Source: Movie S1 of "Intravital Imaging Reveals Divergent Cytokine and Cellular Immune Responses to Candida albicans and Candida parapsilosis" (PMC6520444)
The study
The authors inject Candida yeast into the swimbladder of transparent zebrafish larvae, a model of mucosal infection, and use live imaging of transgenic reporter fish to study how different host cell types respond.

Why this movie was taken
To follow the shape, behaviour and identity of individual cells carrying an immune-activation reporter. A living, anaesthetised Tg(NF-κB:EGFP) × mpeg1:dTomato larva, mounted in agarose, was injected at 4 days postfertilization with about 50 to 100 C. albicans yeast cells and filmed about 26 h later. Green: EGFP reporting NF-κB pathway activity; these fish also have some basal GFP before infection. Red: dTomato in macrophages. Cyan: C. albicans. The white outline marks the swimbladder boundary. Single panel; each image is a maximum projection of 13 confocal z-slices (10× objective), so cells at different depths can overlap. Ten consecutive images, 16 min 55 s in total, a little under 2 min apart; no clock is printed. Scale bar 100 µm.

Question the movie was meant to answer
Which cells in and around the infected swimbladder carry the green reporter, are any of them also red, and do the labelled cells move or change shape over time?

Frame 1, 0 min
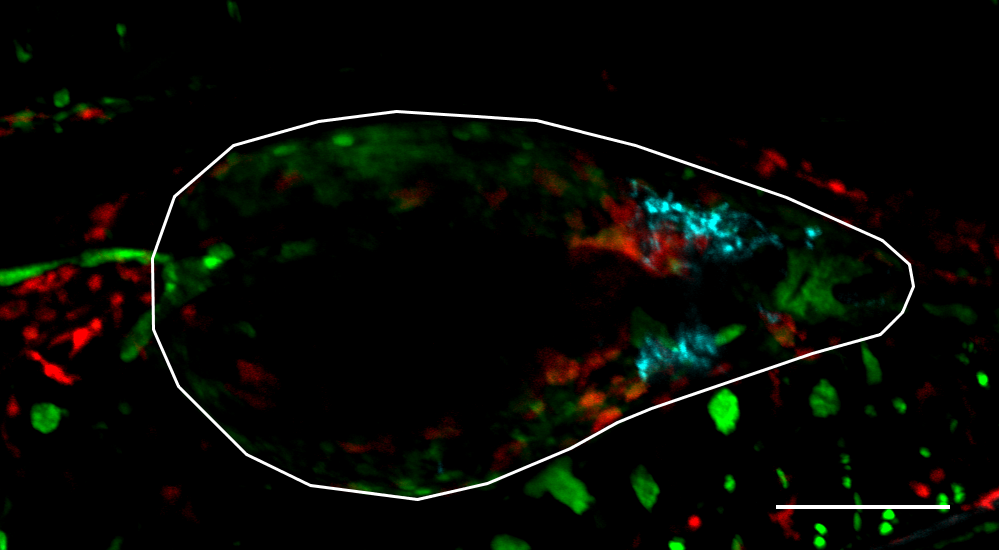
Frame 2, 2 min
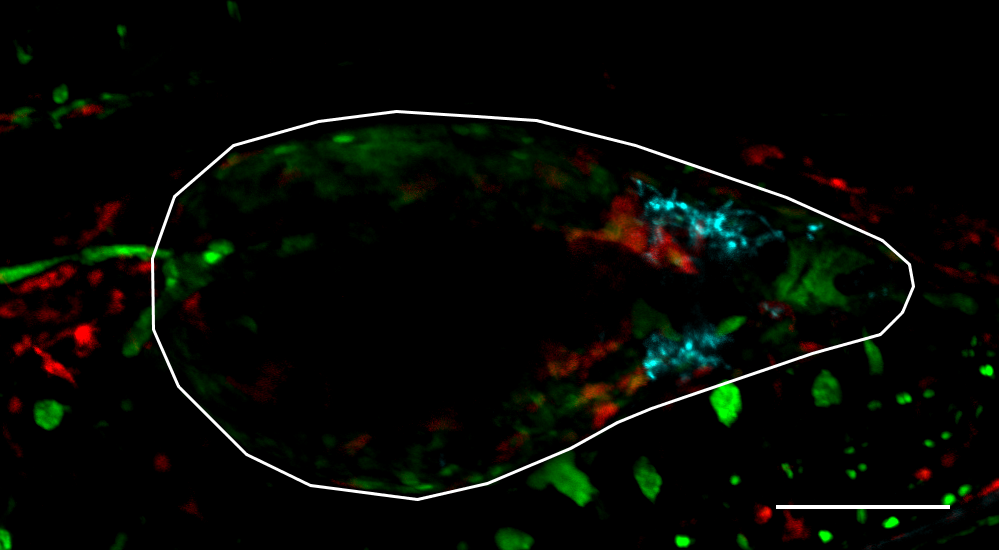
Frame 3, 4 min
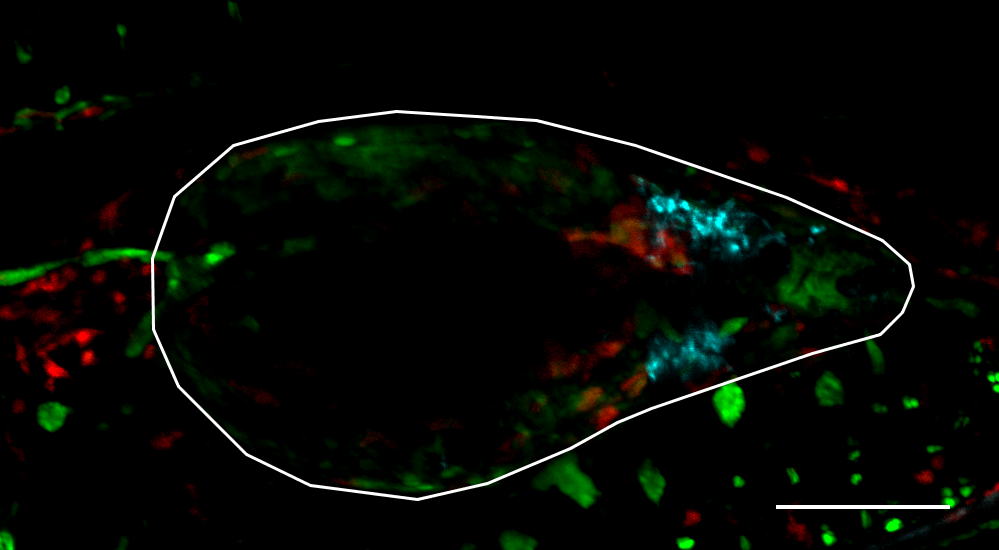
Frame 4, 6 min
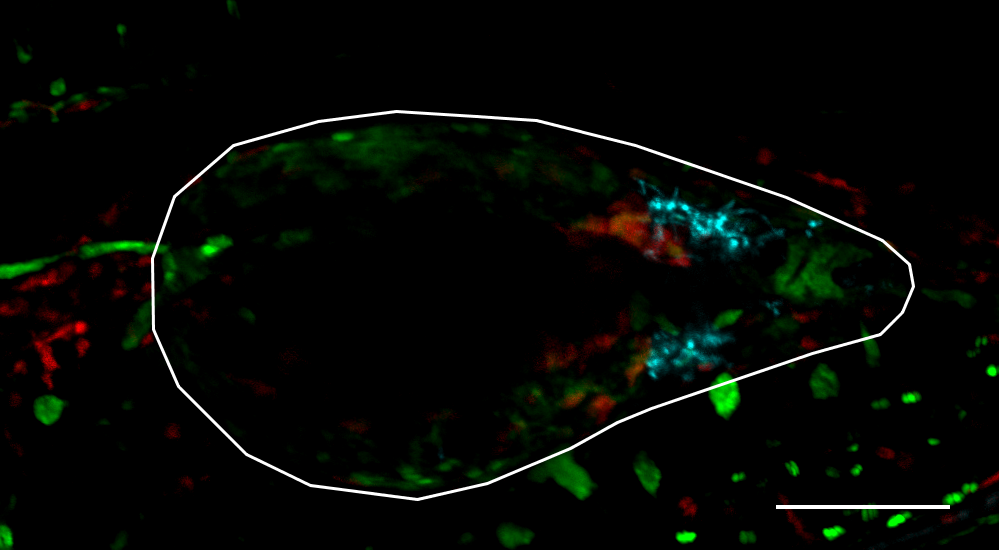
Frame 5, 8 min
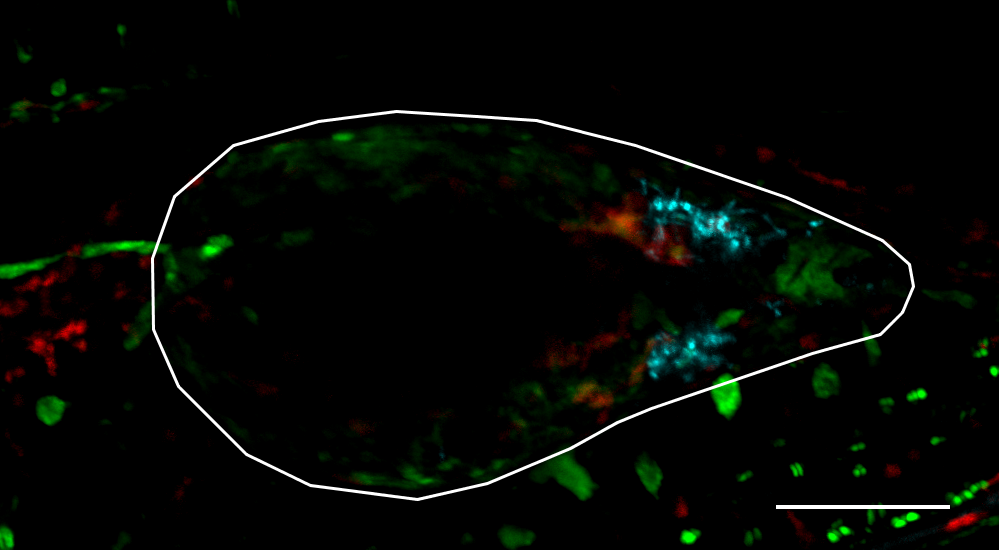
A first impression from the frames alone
Macrophages carry the NF-κB reporter at the fungus but not at the broad end. Seen: several bodies beside both clumps carry EGFP and dTomato. In the upper group and the bodies below the lower clump, both signals change outline together over several frames. Equally bright macrophages beyond the broad end show no detectable EGFP, so dTomato spillover cannot explain the pattern. Inference: fungal contact may switch the reporter on, activated cells may be retained, or two macrophage subsets may be present. Overlap with EGFP-positive wall tissue in the projection remains possible.

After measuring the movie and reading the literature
Immune reporter lights up in some fungus-side macrophages
In one infected fish, about half of the macrophage pieces near the fungus inside the swimbladder show a green immune-activation signal that almost none outside it show, but touching the fungus does not predict it, and the authors already reported double-labelled cells.

The tests that would settle this finding cannot be run here: single z-slices, filming before contact, and a mock-injected fish with both reporters. The cause is therefore untested, and everything below comes from one fish.

What is seen is a real but loose contrast. In the first image, 8 of 15 macrophage pieces within 35 um of the fungus inside the swimbladder carry EGFP, with 5 negative and 2 ambiguous. Outside the swimbladder it is 1 of 34, including 0 of 19 beyond the broad end. Those outside cells are often brighter in red, so dTomato spilling into green cannot explain the pattern. Around the lower clump, green and red change shape together in 6 of 6 intervals. In the upper elongated cell they do so in 5 of 6. This holds after correcting local drift, and the green outline visibly follows that cell.

Several results count against the stronger reading. Inside the bladder, EGFP shows no trend with distance from the fungus (27 pieces, p=0.90). Pieces within 10 um are mixed: 1 of 5, 3 of 6 and 3 of 4 positive in the first three images. The disappearance of negatives in the third goes with fading red, so I do not claim that negative contacting cells persist. One apparent double-positive near the tail is an overlap: the red moves off and the green stays. Other lower positives sit on green wall. Far inside the bladder, 1 of 7 is positive, but those pieces are dim and three are ambiguous. The contrast may thus be between inside and outside the infected organ rather than near and far from fungus.

No other movie carries the NF-kB reporter. The tnfa movie shows mostly negative macrophages far from fungus, but also bright positive ones away from it.

The source paper already shows the main cells. Figure 4E is this movie's first frame, with the upper cell and one beside the lower clump outlined as moving double-positive macrophages; the text gives 6 of 43. My larger fraction reflects split pieces, a loose threshold and overlaps. The Discussion says macrophages activated NF-kB. I found no near-versus-outside comparison. Recruited macrophages switching on this kind of reporter are known from wounds.

Double-positive macrophages are very likely real. Activation by the infected compartment is a reasonable inference, at about 0.55; contact as the switch is poorly supported, at about 0.15. Interest is low because the cells are in print and the remaining contrast is confounded.

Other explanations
1. Projection overlap with EGFP-positive wall. For: proven for the tail body; lower positives with ring 13-18. Against: shared shape change beats shifted nulls after registration. As the whole explanation about 0.07; as contributor to some counted positives, likely.
2. dTomato spillover: against, bright red bodies with EGFP near zero. About 0.01.
3. Inside versus outside the organ, or two subsets, rather than nearness to fungus. For: 32 of 34 outside pieces are negative, some only about 25-33 um from fungus; inside distance trend absent. Against: inside, beyond 130 px only 1 of 7 is positive, but these are dim and 3 are ambiguous. About 0.3.
4. Engulfed EGFP debris: the compact green spot at the right of the upper group moves within red. About 0.15 for that spot; not tested.
5. Retention of cells activated elsewhere: untested in 17 min. About 0.1.

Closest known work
Nearest: PMC6520444 (opened, source): same movie, same double-positive cells named and counted. Left over: the near/outside contrast (8/15 vs 1/34 pieces, one fish) and its failure to follow contact.
PMC12134371 (passages opened): macrophages recruited to tail wounds show NFKB:EGFP from 2 h; same kind of event, injury not fungus.
PMC3759345 (passages opened): same organ and NF-kB reporter theme; epithelial activation in contacting and neighbouring cells and at a distance; epithelium, not macrophages.
PMC4521581 (passages opened): some recruited macrophages switch on tnfa:eGFP at wounds and at E. coli; other reporter.
PMC12077223 and PMC10863406 (keyword searched): no NF-kB reporter passage on macrophages found.

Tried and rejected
DTomato spillover rejected. Cyan leak handled by subtracting blue. Overlap rejected as the whole account by shifted nulls before and after registration, accepted for the tail body. Distance gradient inside the bladder looked for twice and not found (n=12; a check, n=27). Upper-wall and lower-wall red bodies left unassigned because they overlie green tissue. Late frames not used because red dims.

